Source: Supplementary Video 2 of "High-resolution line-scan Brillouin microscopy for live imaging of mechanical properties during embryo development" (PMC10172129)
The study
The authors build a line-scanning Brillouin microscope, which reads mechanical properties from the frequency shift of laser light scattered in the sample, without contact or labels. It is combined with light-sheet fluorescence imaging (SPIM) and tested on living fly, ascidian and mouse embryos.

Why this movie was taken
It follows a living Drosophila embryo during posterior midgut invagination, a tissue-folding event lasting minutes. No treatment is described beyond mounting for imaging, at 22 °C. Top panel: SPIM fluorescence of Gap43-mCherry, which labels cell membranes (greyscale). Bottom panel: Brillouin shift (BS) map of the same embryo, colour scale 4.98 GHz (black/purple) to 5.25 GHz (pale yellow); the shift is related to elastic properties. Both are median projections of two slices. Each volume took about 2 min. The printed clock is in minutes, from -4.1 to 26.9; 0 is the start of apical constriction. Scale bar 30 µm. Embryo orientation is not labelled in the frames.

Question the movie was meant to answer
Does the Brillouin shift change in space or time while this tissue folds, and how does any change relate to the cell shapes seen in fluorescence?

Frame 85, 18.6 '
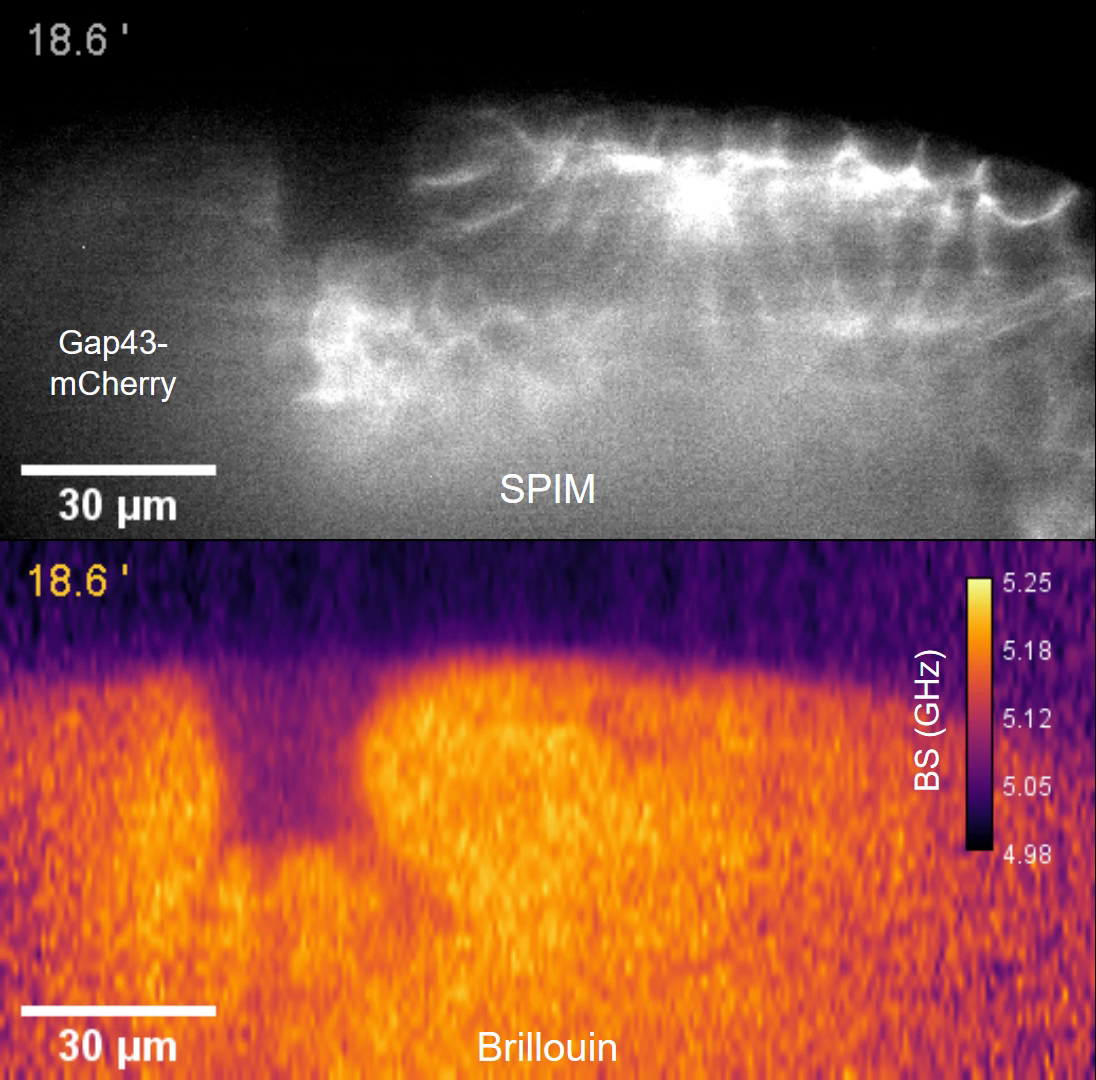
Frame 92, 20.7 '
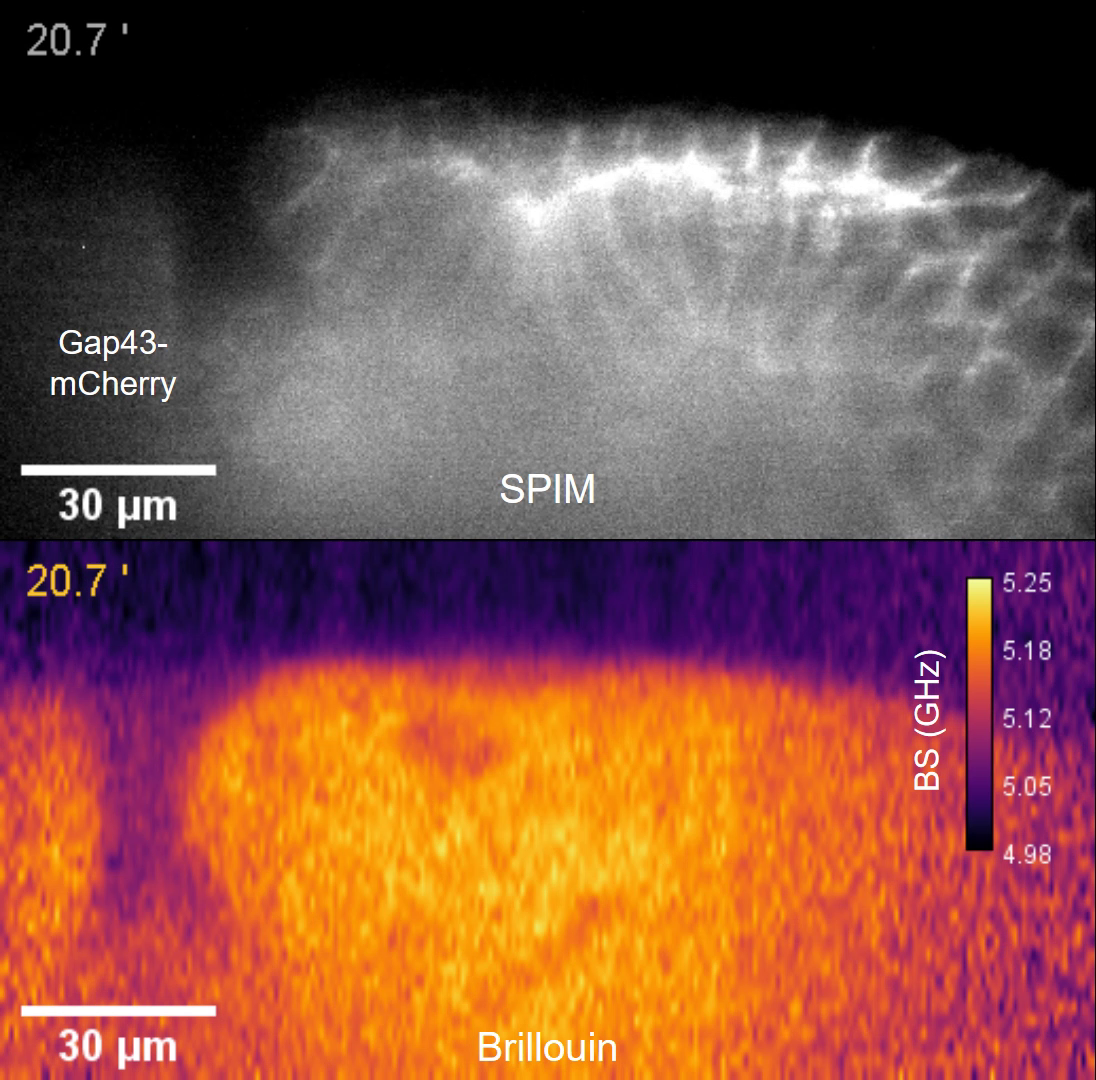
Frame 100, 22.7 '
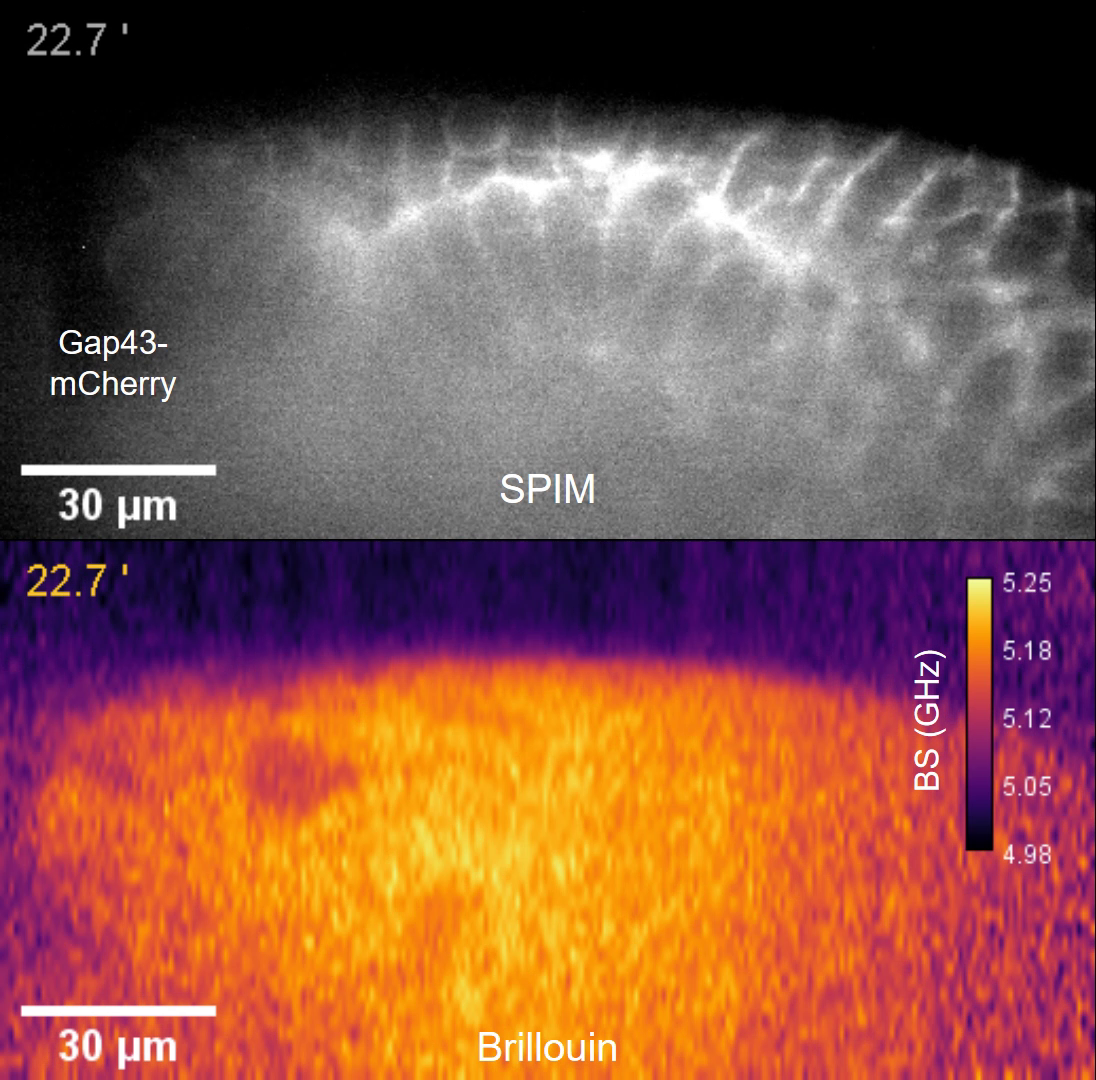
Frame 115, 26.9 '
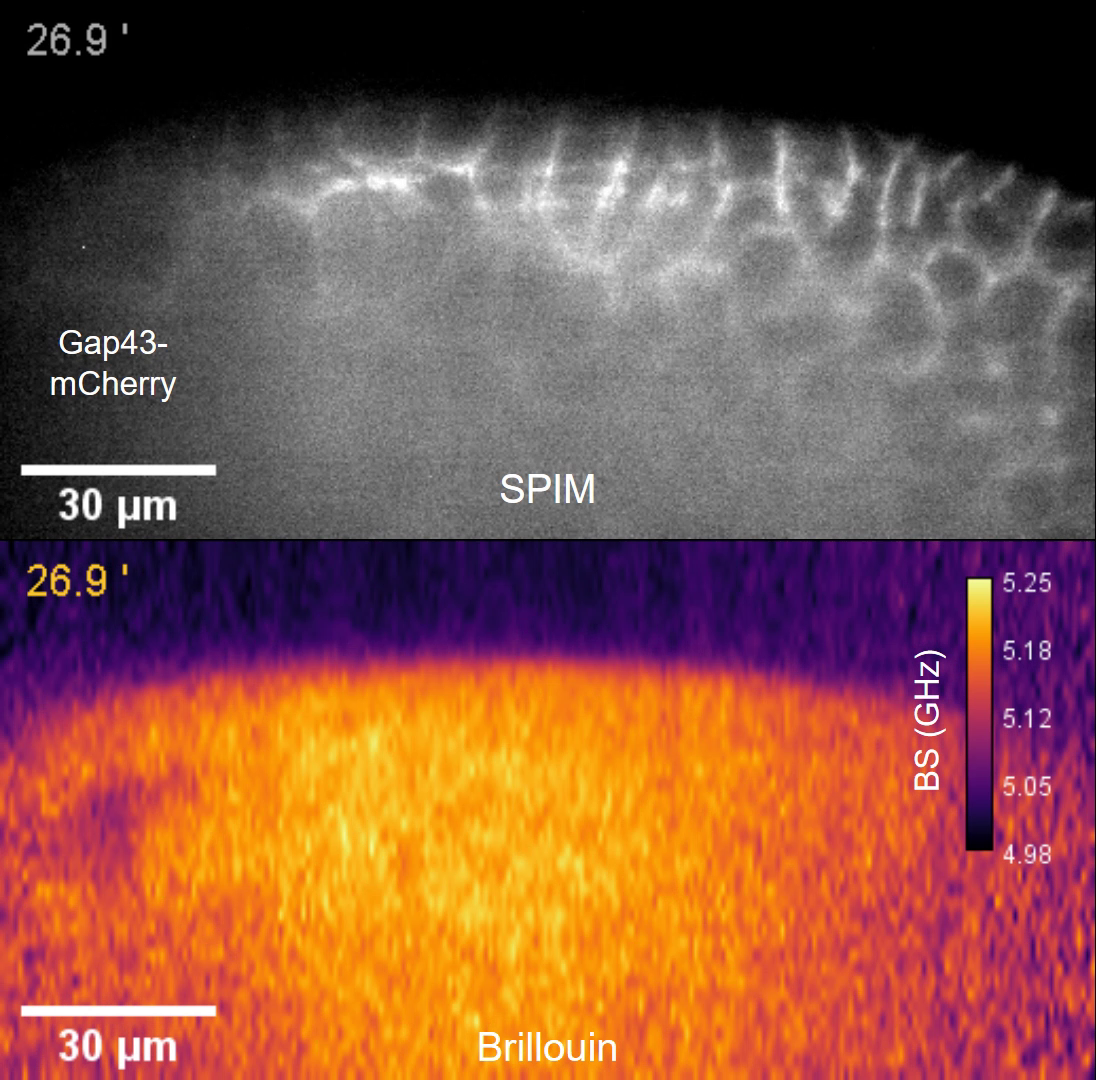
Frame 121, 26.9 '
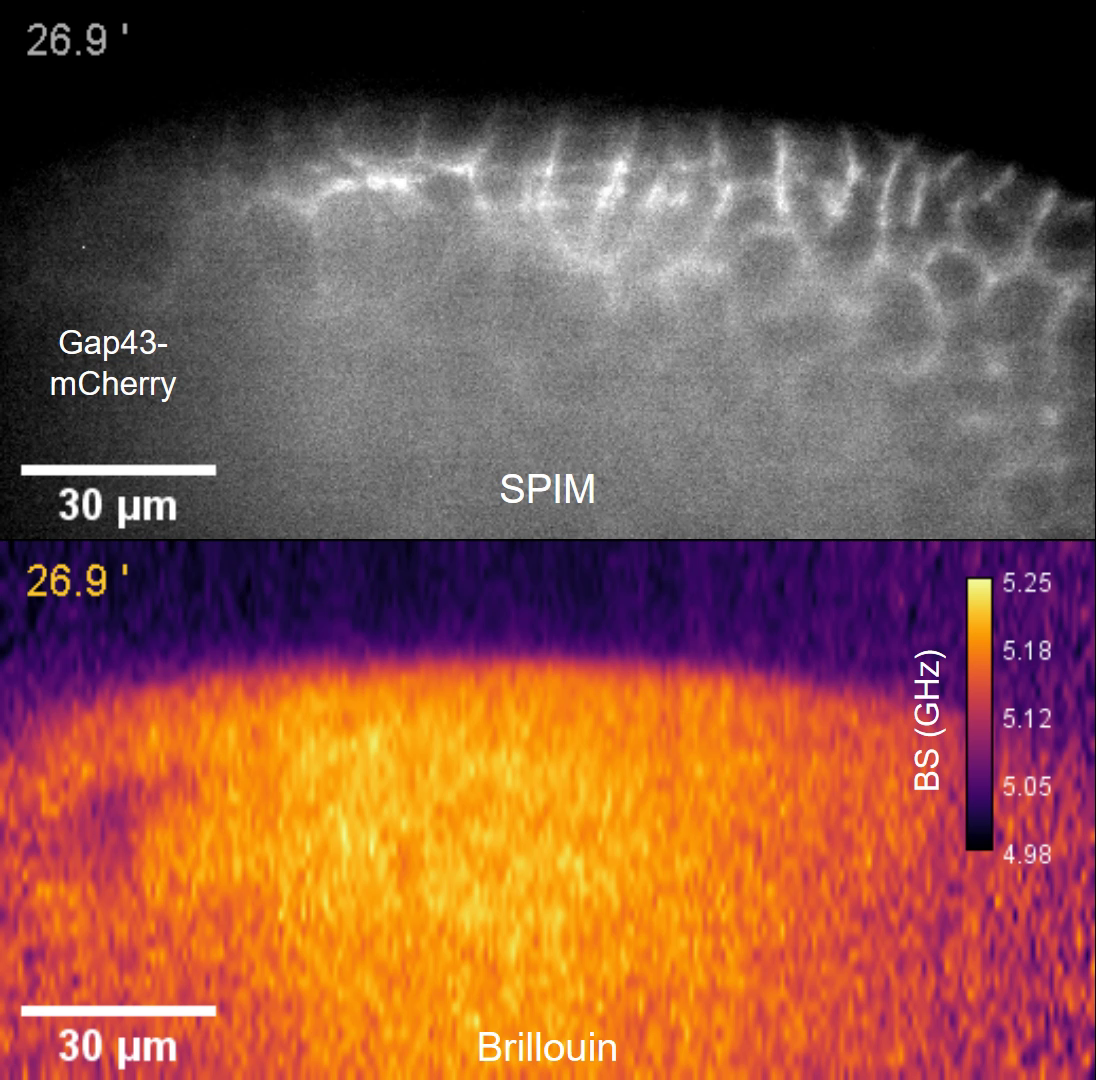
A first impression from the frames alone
A low-shift pocket sits at a rosette-like membrane focus and travels with the germband: possibly a residual internal lumen. Seen: the pocket is faint at 18.6 min, clear at 20.7 and 22.7, and present to the end, about 40 MHz below its neighbours. In fluorescence, an intense Gap43-mCherry focus with inner membranes radiating from it moves at the same speed, leading or lagging by a roughly constant 10 µm panel offset. A co-moving low-shift spot at a convergence of membranes cannot be a fixed optical profile. Established: the mesoderm folds in as a tube with its apices facing a transient lumen, and the hindgut/proctodeal region also indents. Inference: the pocket may be a fluid-filled remnant of such a lumen, for example the posterior end of the mesodermal tube, or a group of hydrated or mitotic cells. A label-free map that detects a hidden lumen would be useful and is not mentioned in the background.

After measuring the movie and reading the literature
A low-reading pocket rides inside a folding embryo
In one fly embryo, in four of the last five time points, a pocket about 15 to 25 micrometres wide with a low Brillouin reading moves with the tissue beneath the surface; what fills it is untested, and membrane dye shows no open cavity there.

What cannot be decided comes first: no fluid, apical or germ-layer marker, no cross-section, no peak amplitude and no second embryo is available, so the contents of this pocket are untested. The one test possible, a dark void in membrane fluorescence, went against an open cavity in 3 of 3 registrable volumes.

What is seen: as the germband slides over the back of one embryo, a low-shift pocket rides beneath its surface. It is detected in 4 of the 5 volumes of the window and is the strongest interior minimum in each of the four (-27 to -39 MHz; -16 to -24 in the twelve others). At 20.7 min the margin is narrow, and at 18.6 min the pocket is only suggested. It lies 53-66 MHz below its ring, or 31-52 by a tighter ring, measures 15-26 by 13-18 um, and deepens from 11 to 20 um. It moves at 10.5, 7.5 and 6.1 um/min, and is therefore not a fixed profile; other low values at the same pixels are mainly the passing midgut cleft.

In 3 of 4 volumes, the pocket coincides with the V-shaped Gap43 focus once the panels are offset by 14, 6 and 6 um; in the fourth it does not. A lag of about one minute would explain these offsets, but lip offsets are too scattered to prove it.

The first reader's residual lumen remains possible. The pocket reads between tissue and cleft fluid, and fluid spaces look low in Phallusia and mouse. Yet Gap43 is 1.3-1.4 times higher at the site, presumed yolk reads in the same range, contrast grows toward the dim left edge, and the closed ventral furrow shows no clear lasting dip. The open furrow's deep dips barely differ from a pre-folding value of 38 MHz, so that control is weak. I prefer a membrane-lined slit (about 38%) over softer cells or apical cytoplasm (30%), a basal gap or yolk (17%), or an optical artefact (12%).

The source text does not mention the pocket, but Fig. 2f shows it unlabelled, apparently in this same embryo. Its Video 3 legend already states that vacuoles read low, so a fluid slit here would be a new case of a known kind. What is added is only the moving pocket and its membrane focus in one embryo. Raw spectra and a section across it would settle slit, cells, yolk or artefact.

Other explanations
(1) Cellular, about 30%: hydrated or softer cells, apical cytoplasm, blebs, EMT or mitosis. For: Gap43 fills the site (3 of 4 volumes); the authors' later paper reports softening with EMT. Against: 31-66 MHz exceeds the 10-20 MHz changes in the source text, though those are tissue averages; no rounded cells seen at the focus by eye, in blurred images. Bright membranes alone do not look low elsewhere (by eye). 
(2) Basal/interstitial gap or yolk, about 17%. For: layers meet here; presumed-yolk boxes read 5.107 and 5.137, within the pocket range. Against: only anatomical expectation that yolk is not so close to the surface; no measurement excludes it. 
(3) Refraction, low-signal or fit artefact, about 12%. For: contrast rises 53 to 66 MHz toward the dim left edge; amplitude and linewidth are not given. Against: it moves with tissue and is the strongest minimum well inside the field at 20.7 and 22.7 min. 
(4) Remnant of the outer midgut cleft, about 3%. Against: the cleft is seen separately, about 40 um ahead, at 20.7 min.

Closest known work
Nearest opened: PMC10172129 (source). Same: fluid spaces (Phallusia vacuoles stated, mouse blastocoel seen) read low, and Fig. 2f pictures this pocket. Left as new: pointing out that the pocket exists, moves, and sits at a membrane focus in 3 of 4 volumes; its identity is not new knowledge because it is untested. PMC12259986 (opened, keyword passages only): same method in fly gastrulation, stiffening in folds and softening in EMT; my keyword passages show no internal pocket. PMC8896829 and PMC4846315 (opened, keyword passages): furrow and embryo-scale mechanics, no Brillouin and no posterior lumen found in passages. PMC11081494, PMC9187723, PMC4636290, PMC6609679, PMC10247533: search results only, not opened. Absence from print is limited to these searches.

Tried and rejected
Rejected: random noise for 20.7-26.9 min (ranked minima, a check, with a narrow margin at 20.7). Fixed optical profile (other large values at those pixels are mainly the passing cleft). Fig. 2f as a second embryo (visual match). 
Weakened: a constant 10 um offset. The focus offset (14, 6, 6 um over 3 volumes) would suit a lag near 1 min (0.8-1.3), but lip offsets are scattered and do not settle it. 
Went against my reading: no void (0 of 3); Gap43 raised; no focus match at 26.9 min; presumed yolk in the same range; VFF deep dips not clearly above a pre-folding value of 38 MHz; closed VFF furrow shows no clear persistent dip. 
Failed or discarded: 18.6 min segmentation leaked; the 14.5 min 'cleft' box read 5.184 and missed the cleft, so cleft values come from 16.5, 18.6 and 20.7 min only. Shifts drawn in a check were set by eye. Not possible: tracing before 18.6 min.

